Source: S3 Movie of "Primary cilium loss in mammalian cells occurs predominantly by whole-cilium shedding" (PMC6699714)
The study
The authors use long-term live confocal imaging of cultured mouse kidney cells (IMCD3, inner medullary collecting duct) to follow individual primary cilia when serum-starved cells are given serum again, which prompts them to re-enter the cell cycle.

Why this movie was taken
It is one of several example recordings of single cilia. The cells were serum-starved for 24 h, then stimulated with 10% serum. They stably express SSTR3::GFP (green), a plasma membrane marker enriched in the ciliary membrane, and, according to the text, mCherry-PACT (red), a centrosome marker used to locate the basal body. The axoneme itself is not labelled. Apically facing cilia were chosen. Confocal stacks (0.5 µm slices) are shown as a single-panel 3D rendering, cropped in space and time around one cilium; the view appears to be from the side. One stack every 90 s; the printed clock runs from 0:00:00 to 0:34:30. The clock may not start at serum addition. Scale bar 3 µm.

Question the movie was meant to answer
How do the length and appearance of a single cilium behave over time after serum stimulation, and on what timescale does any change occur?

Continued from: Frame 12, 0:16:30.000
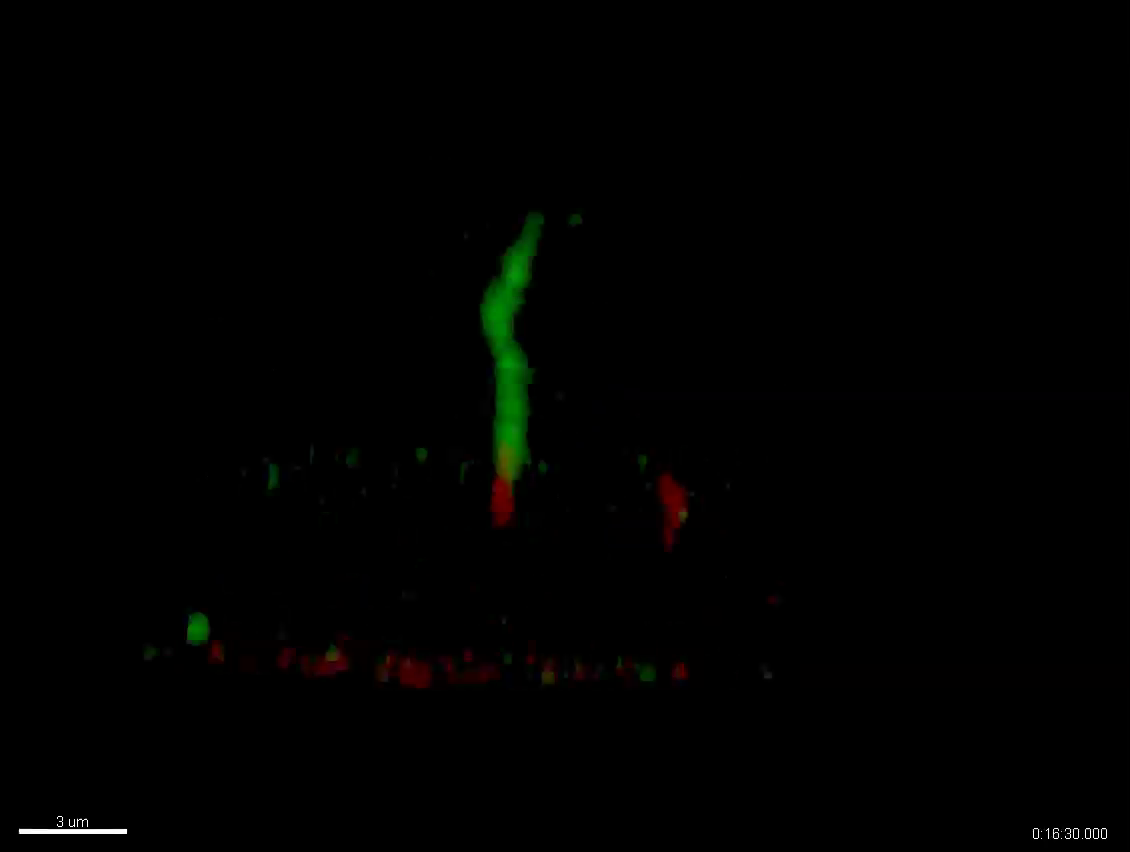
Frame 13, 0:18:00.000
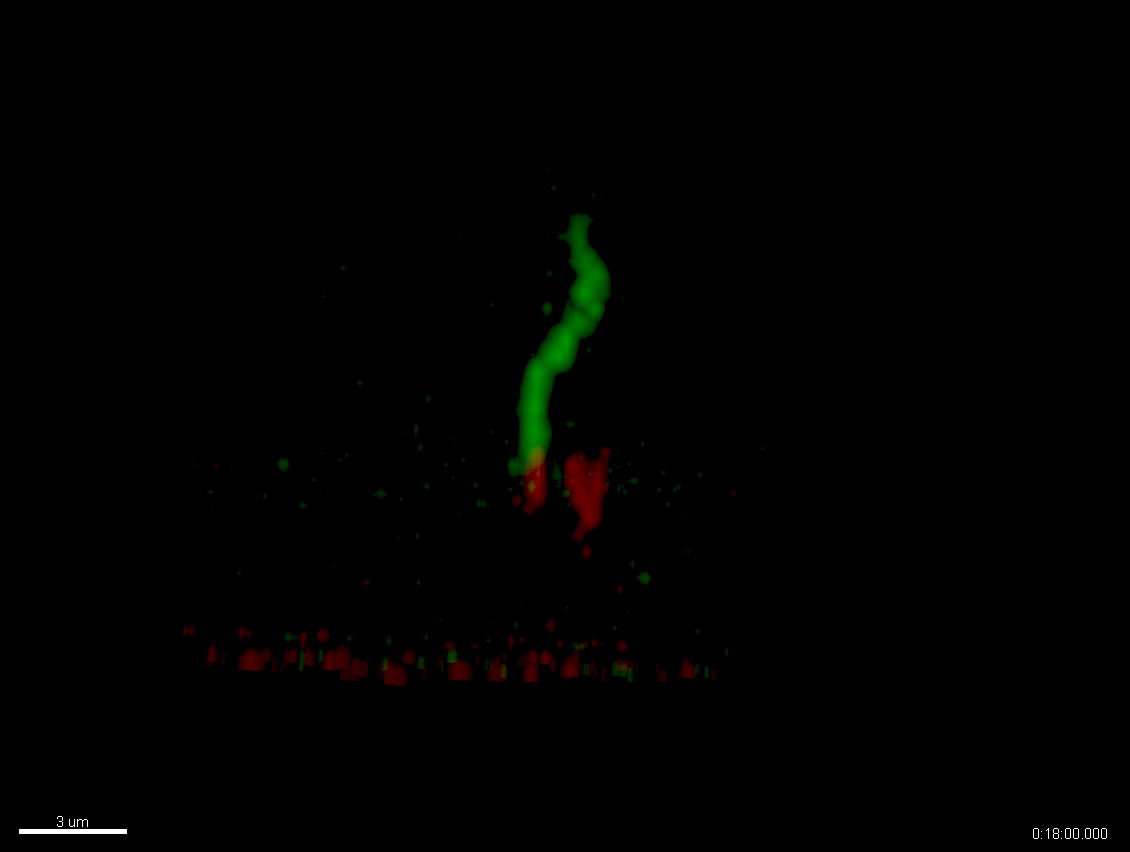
The cilium remains whole and seated on its basal body, with no sign of resorption: its SSTR3 membrane still traces about 7.5 µm along the curve. The S-bend persists but is nearly mirrored, with the middle bowing to the opposite side. A flexible axoneme could be pushed over this way within 90 s. The limits of the imaged volume stay within their earlier scatter and the ciliary base keeps to the same side of it, so there is no evidence that the viewpoint turned; the swing is more likely the cilium's own.

The sheath looks beaded through its upper bend, which could be membrane varicosities or simply slice steps. No piece of it has separated.

The second mCherry-PACT body persists, so it is unlikely to be a one-frame artefact. It looks broader and now lies about 1.4 µm from the basal signal, against 4.7 µm. It may have moved closer, or this may be a different body, because identity cannot be followed across 90 s. Either way, nothing here supports centriole separation, and a neighbouring centrosome or an aggregate remains possible.

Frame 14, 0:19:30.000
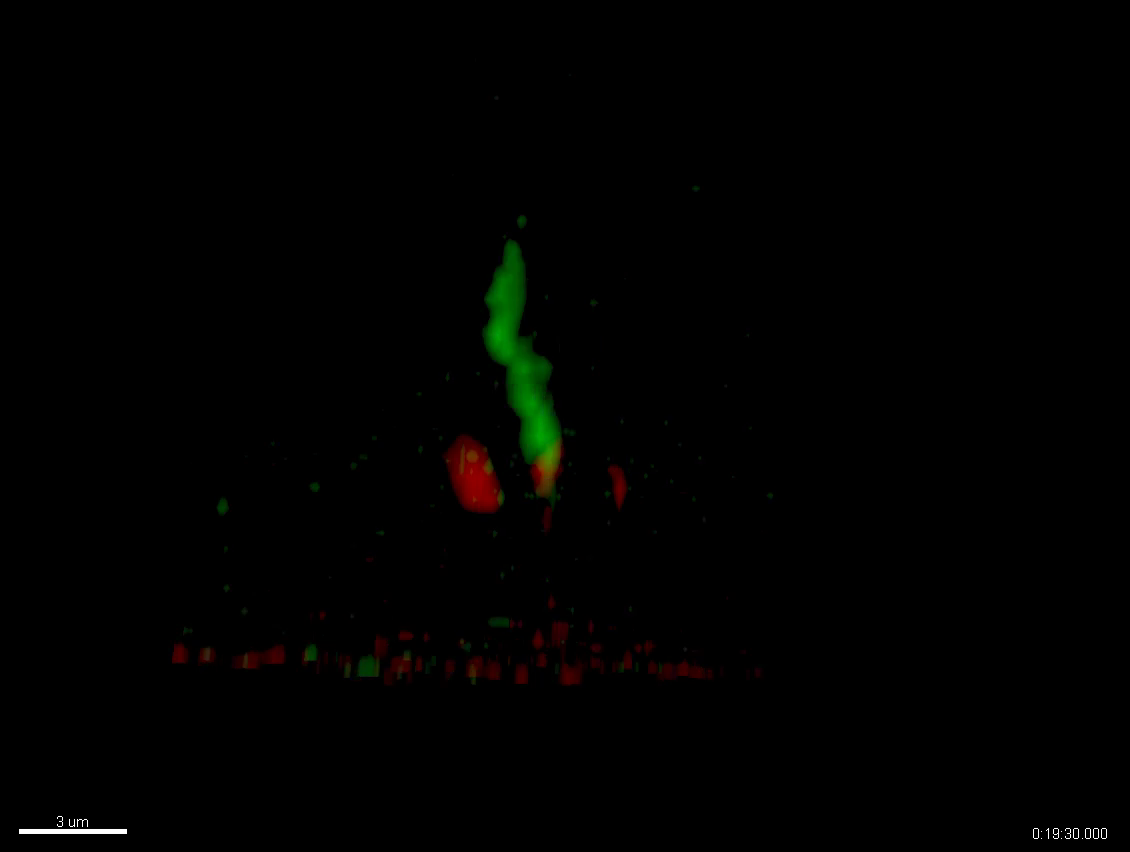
The cilium is still whole and anchored, with no resorption established: its SSTR3 membrane traces about 6.6 µm to the foot, or just over 7 µm including its overlap with the basal mCherry-PACT signal, against 7.5 µm before. The upper shaft now leans to the opposite side and the sheath looks thicker and stepped through its middle, more likely sway during the stack than swelling, as this appearance has come and gone before. A small SSTR3 speck lies about 0.5 µm beyond the tip. It could be a released vesicle, but no budding was seen and the shaft has not clearly shortened.

The large mCherry-PACT signal now lies on the other side of the basal body, about 2 µm away. The imaged volume keeps its limits while the cilium's lean reverses, so a turned view is unsupported; either this body moved about 3 µm in 90 s or a different body is in view. It is about 2 µm long, large for a centriole, and a third, smaller body now lies opposite. Aggregates or mCherry-filled vesicles therefore seem likelier than a separating daughter centriole.

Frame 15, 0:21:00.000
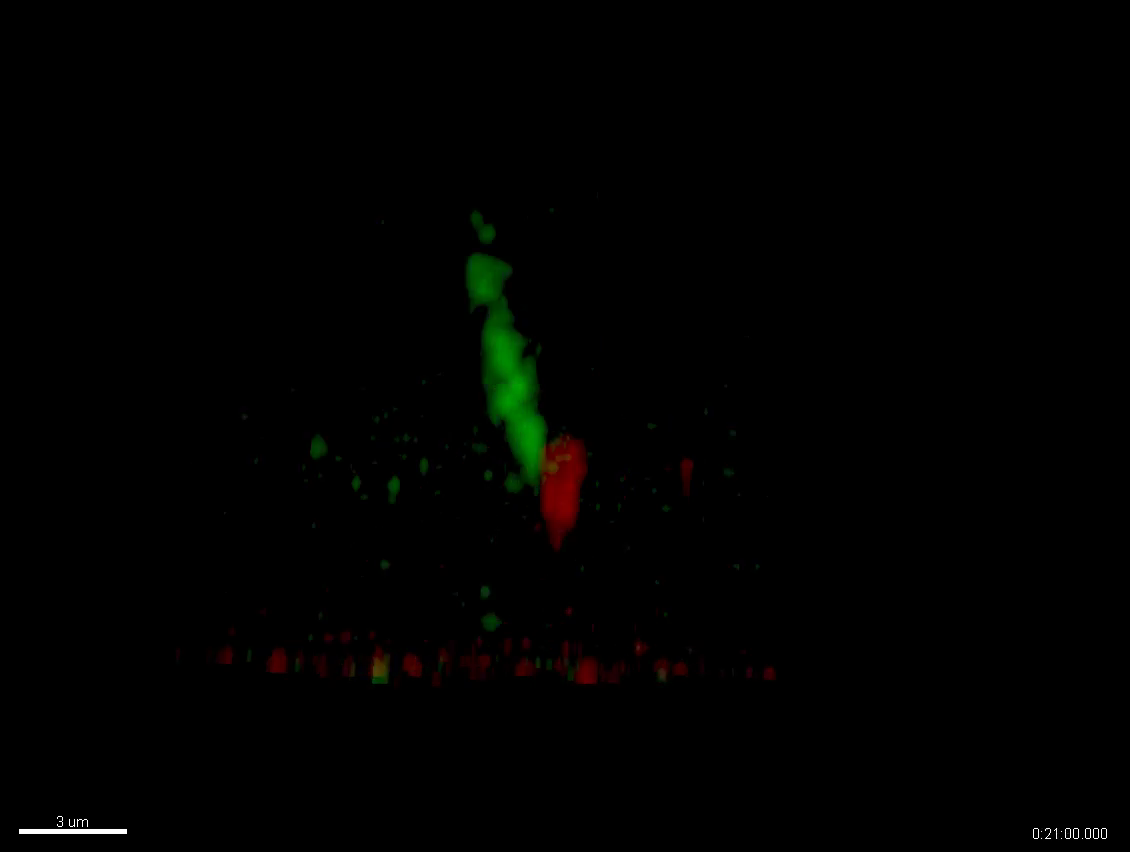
The cilium keeps its length, but its distal end looks more fragmented. The continuous SSTR3 sheath spans about 6.5 µm, against 6.6 µm, and leans at a similar angle, straighter than before. Its last micron is a dimmer, wider block on a narrow neck, and two beads about 0.4 µm across lie just beyond, in line with it. They could be vesicles budding from the tip, following the single speck at 19:30, or a thin, swaying tip broken up between slices. Similar necks have come and gone, so neither shedding nor resorption is established. More SSTR3 puncta surround the base, possibly vesicles or patches of cell membrane.

The large mCherry-PACT body now abuts the foot and probably hides the basal body, so docking must be inferred. It and the smaller body both lie roughly 2 µm further to the same side, while the ciliary foot moved much less, which fits drift of the two together relative to the basal body if they are the same bodies as before. The large body still has SSTR3 specks over it, which fits a vesicle or aggregate better than a centriole, though overlap in projection is possible.

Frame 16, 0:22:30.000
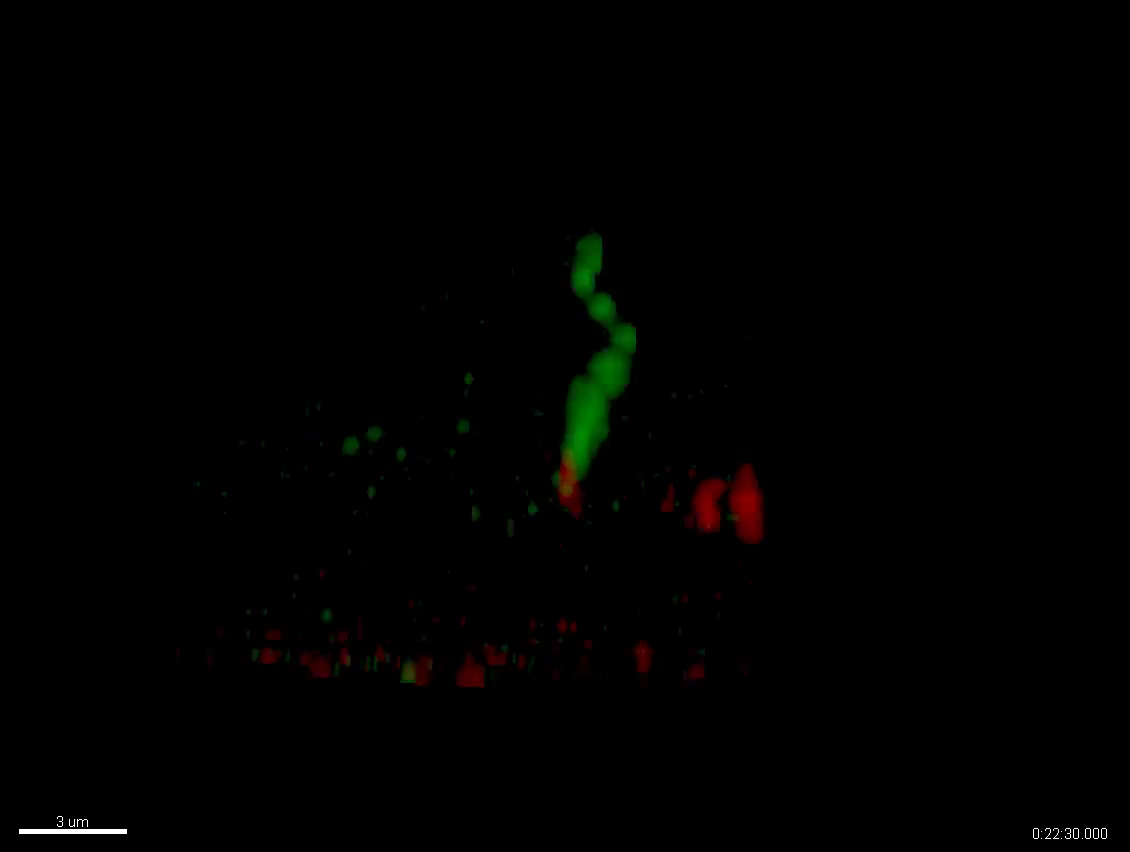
The cilium has kept its length but now looks strongly beaded. Its SSTR3 membrane traces about 7.5 µm, against roughly 7.8 µm at 21:00 if the two beads beyond the tip are included. Those beads were therefore probably part of a thin, swaying tip rather than shed vesicles. The lower 2 to 3 µm remains a smooth shaft, while the upper half zigzags as a chain of swellings 0.6 to 0.8 µm across, all still touching. Sway between slices could chop a bent tip into such beads, but they might be real varicosities, where membrane pearls over a weakened or thinned axoneme. If real, they should persist. No resorption or release is evident.

A slim mCherry-PACT signal is again visible at the foot, so the basal body is still docked and the large body was a separate object. Two large bodies now lie about 4 and 5 µm away. A neighbouring cell's centrosome is possible, but their size and the small fragments nearby still fit aggregates or vesicles.

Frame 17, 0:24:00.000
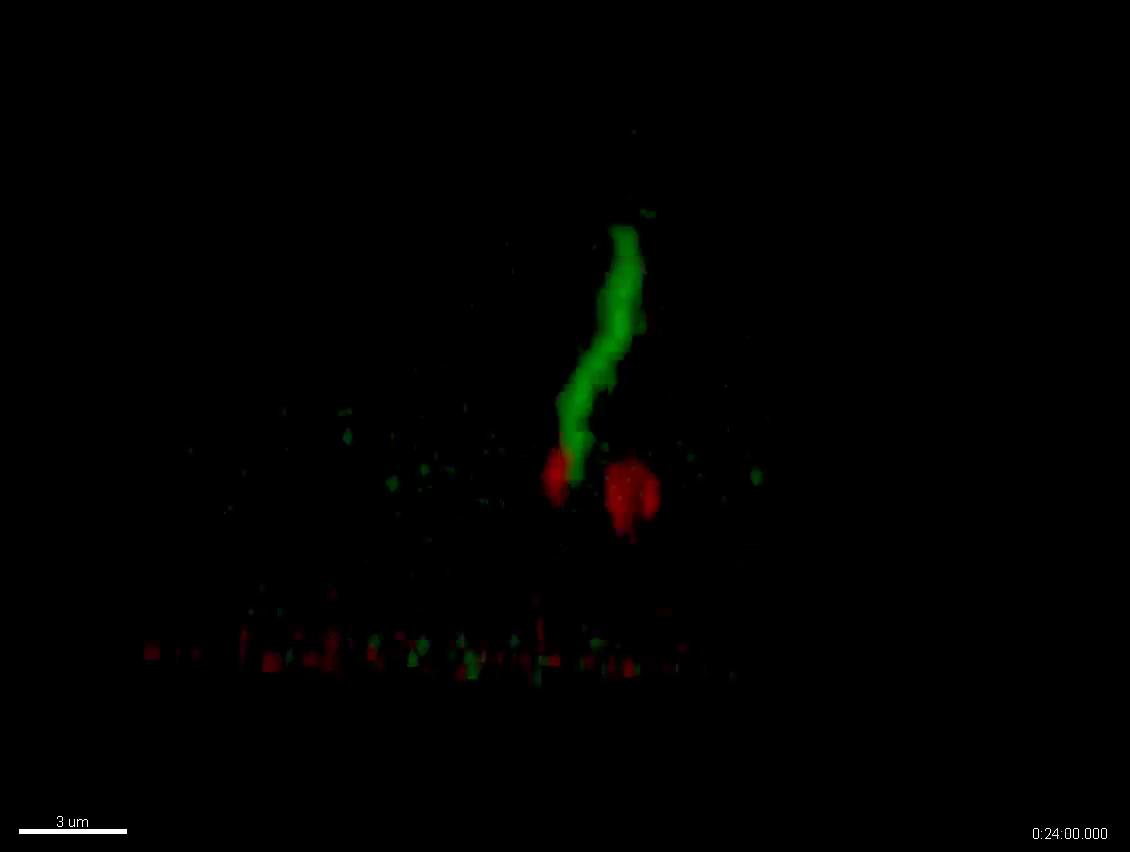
The cilium is still whole and anchored, and its beaded upper half has become a continuous SSTR3 sheath within 90 s. Last time I said real varicosities should persist. They did not, so the beads were probably a swaying tip chopped up between slices, although brief, reversible pearling of the membrane is not excluded. The membrane traces about 7.4 µm through a gentle S-bend, against 7.5 µm, so the cilium shows no resorption. A faint SSTR3 speck lies about 0.5 µm beyond the tip, but such specks have come and gone without measurable loss of length, and no release was seen.

The basal mCherry-PACT signal sits beside the foot and slightly overlaps it, consistent with a docked basal body. The two large bodies now appear as one two-lobed mass about 2 µm away. They may have moved together, or they may overlap at different depths; neither indicates that the centrioles have separated.

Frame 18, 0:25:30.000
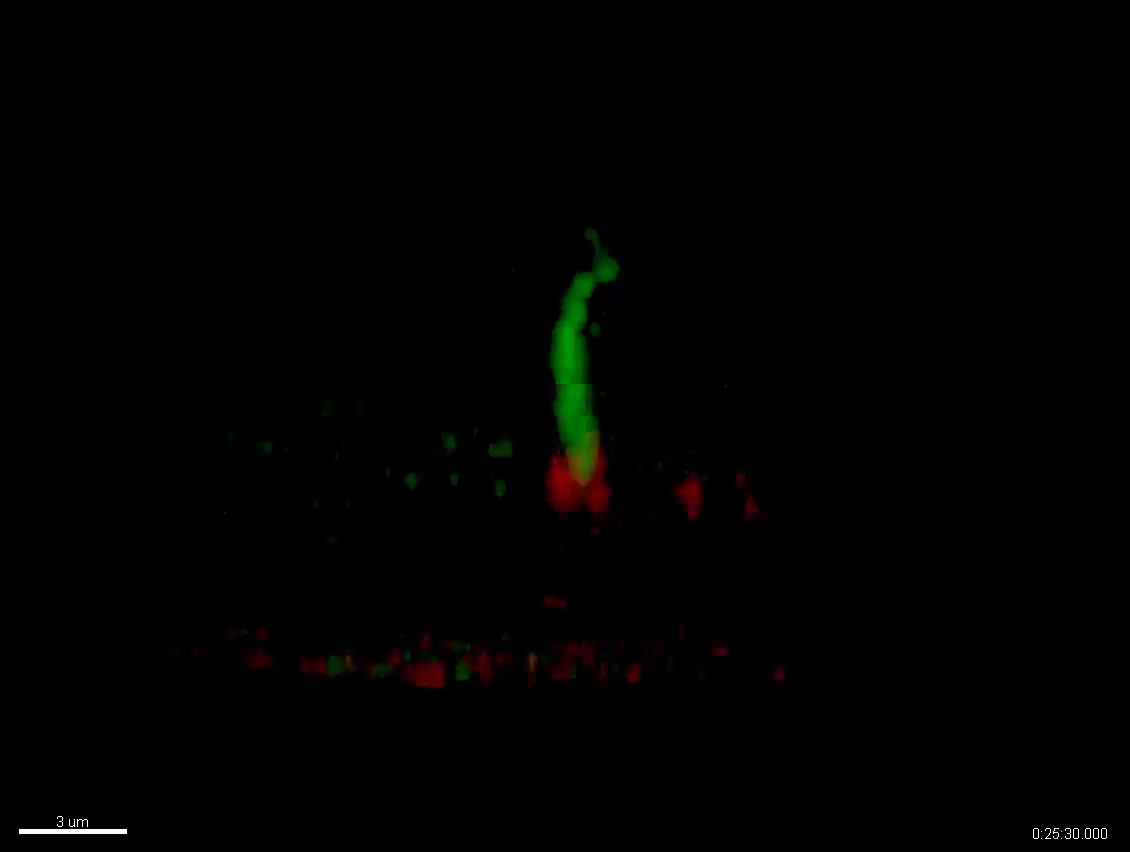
The ciliary tip has remodelled or been drawn out, while the cilium as a whole remains unshortened and anchored. SSTR3 membrane traces about 7.5 µm from foot to extreme tip, against 7.4 µm. However, the continuous shaft accounts for only about 6 to 6.5 µm of this. Beyond it sits a round, dimmer bead about 0.6 µm across, ending in a wisp roughly 1 µm long. This smooth bead-and-thread shape looks less like slice-to-slice chopping than the earlier zigzag did. It could be membrane pearling or a vesicle forming on a membrane tether, perhaps where the axoneme is thin or absent, but a curled, swaying tip is still possible. The bead still touches the shaft, so nothing has been shed. A speck beside the upper shaft has no visible origin.

mCherry-PACT now flanks and overlaps the foot as two lobes. They could be the centriole pair, but their combined width of about 1.7 µm suggests that a neighbouring body overlaps the basal body. Two smaller bodies lie about 3 and 5 µm away, so the earlier mass has separated or different bodies are now in view.

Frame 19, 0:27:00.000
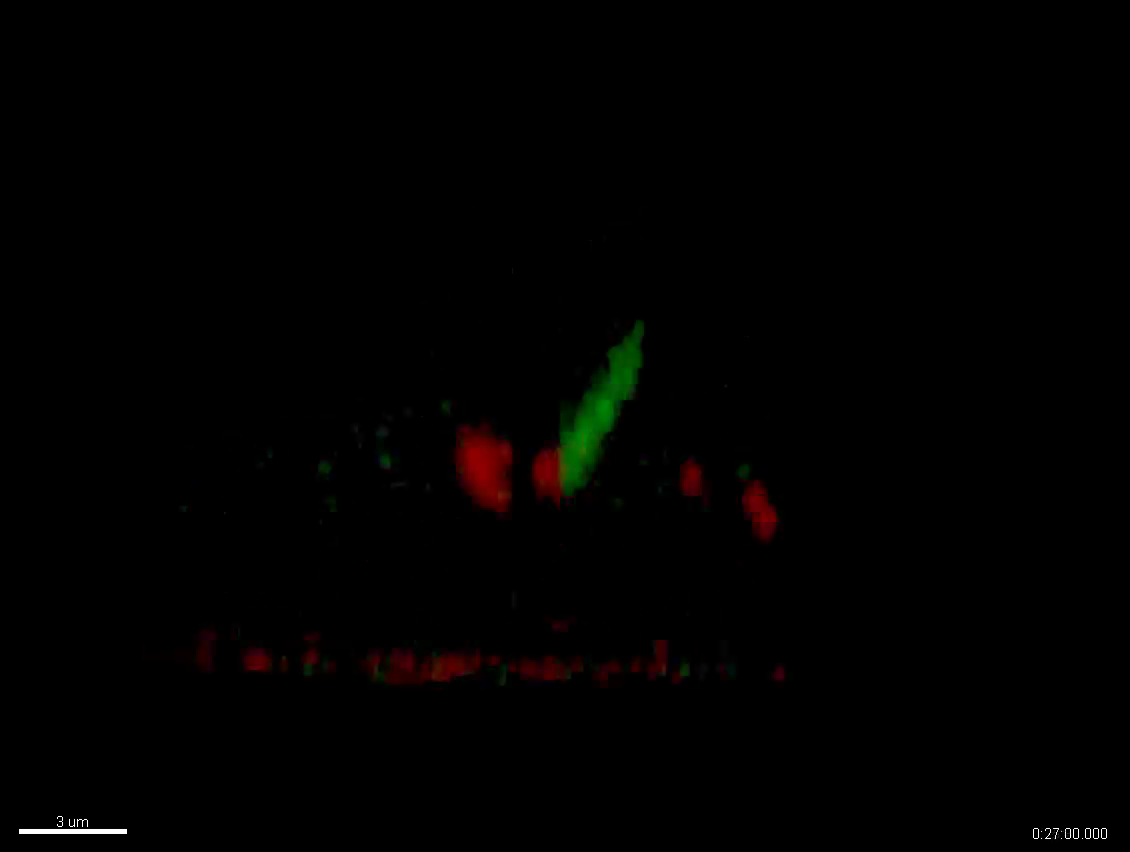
The cilium has lost its bead-and-thread tip and looks shorter, but tip shedding or resorption is not yet proven. SSTR3 membrane now spans about 5.2 µm against 7.5 µm. Losing the bead and wisp would explain only part of that drop, because the continuous shaft alone was 6 to 6.5 µm.

The cilium could have released its tip as a vesicle and shortened further, yet no released bead is visible nearby, though one could have drifted away within 90 s. Alternatively, the shaft leans strongly toward or away from the viewer and is foreshortened, as probably happened at 7:30 when it measured 5 µm and later spanned 7 µm. Its broad, stepped, dimmer sheath fits sway during the stack. A real loss should persist.

One mCherry-PACT body remains against the foot, so the basal body is probably still docked. A body about 2.4 µm long now lies some 2 µm from it, supporting the view that a neighbouring object, not the daughter centriole, formed the second lobe at 25:30.

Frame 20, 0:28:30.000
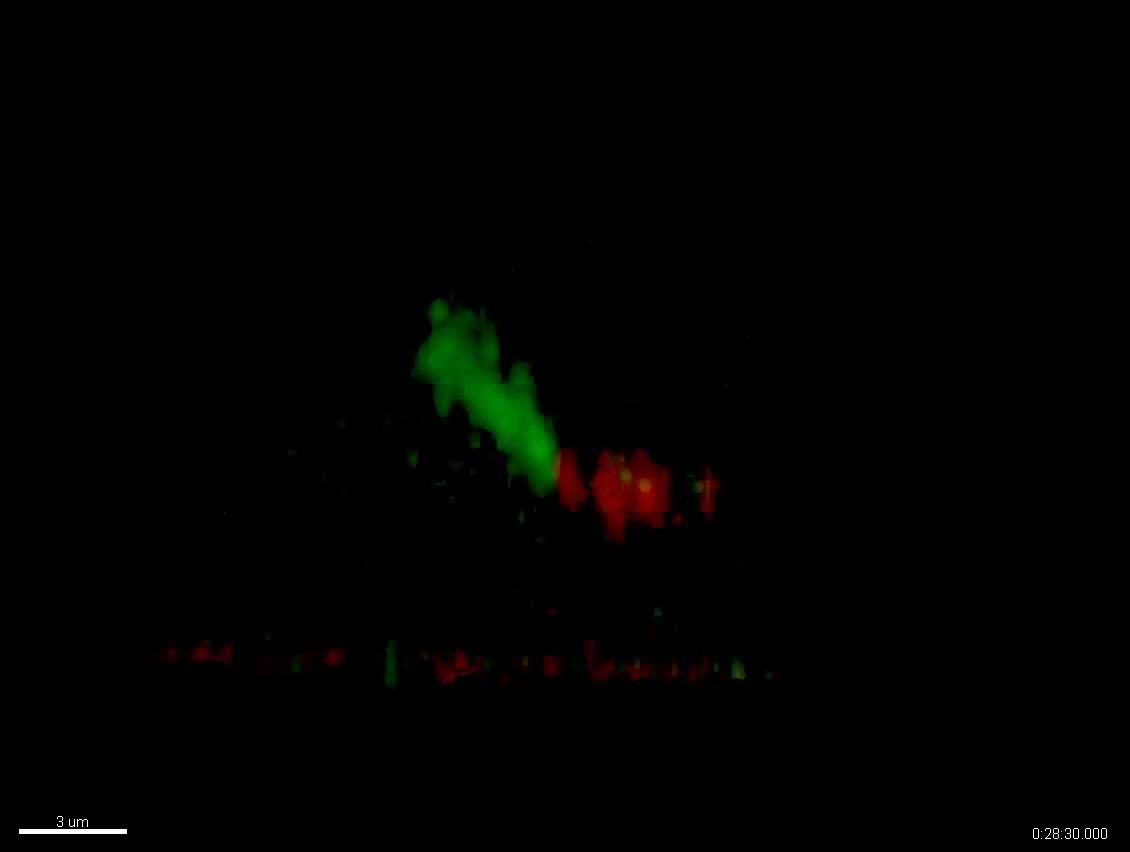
The cilium is still attached, and the sharp loss of length at 27:00 did not persist, so wholesale shortening in that interval now looks unlikely. Its SSTR3 membrane spans about 6.1 µm, against 5.2 µm, which supports foreshortening. It has not regained 7.5 µm, however, so loss of the bead and wisp remains possible.

The ciliary outline is now unusually broad: the lower shaft is about 1 µm wide, but the distal part spreads to just over 2 µm, with side lobes and a small knob at the tip. The membrane could be ballooning or folding around a curled or weakened distal axoneme. A tip sweeping through several slices would also give this shape, and similar broadening vanished after 6:00. Nothing has visibly detached.

The basal mCherry-PACT signal still touches the foot, consistent with docking. A large mCherry-PACT mass now lies on the other side of the basal body as the cilium's lean reverses. The imaged volume keeps its limits and the base its side, so the bodies probably moved or changed places rather than the view. Two SSTR3 puncta overlie the mass, which may favour a vesicle or aggregate, although overlap in projection is possible.

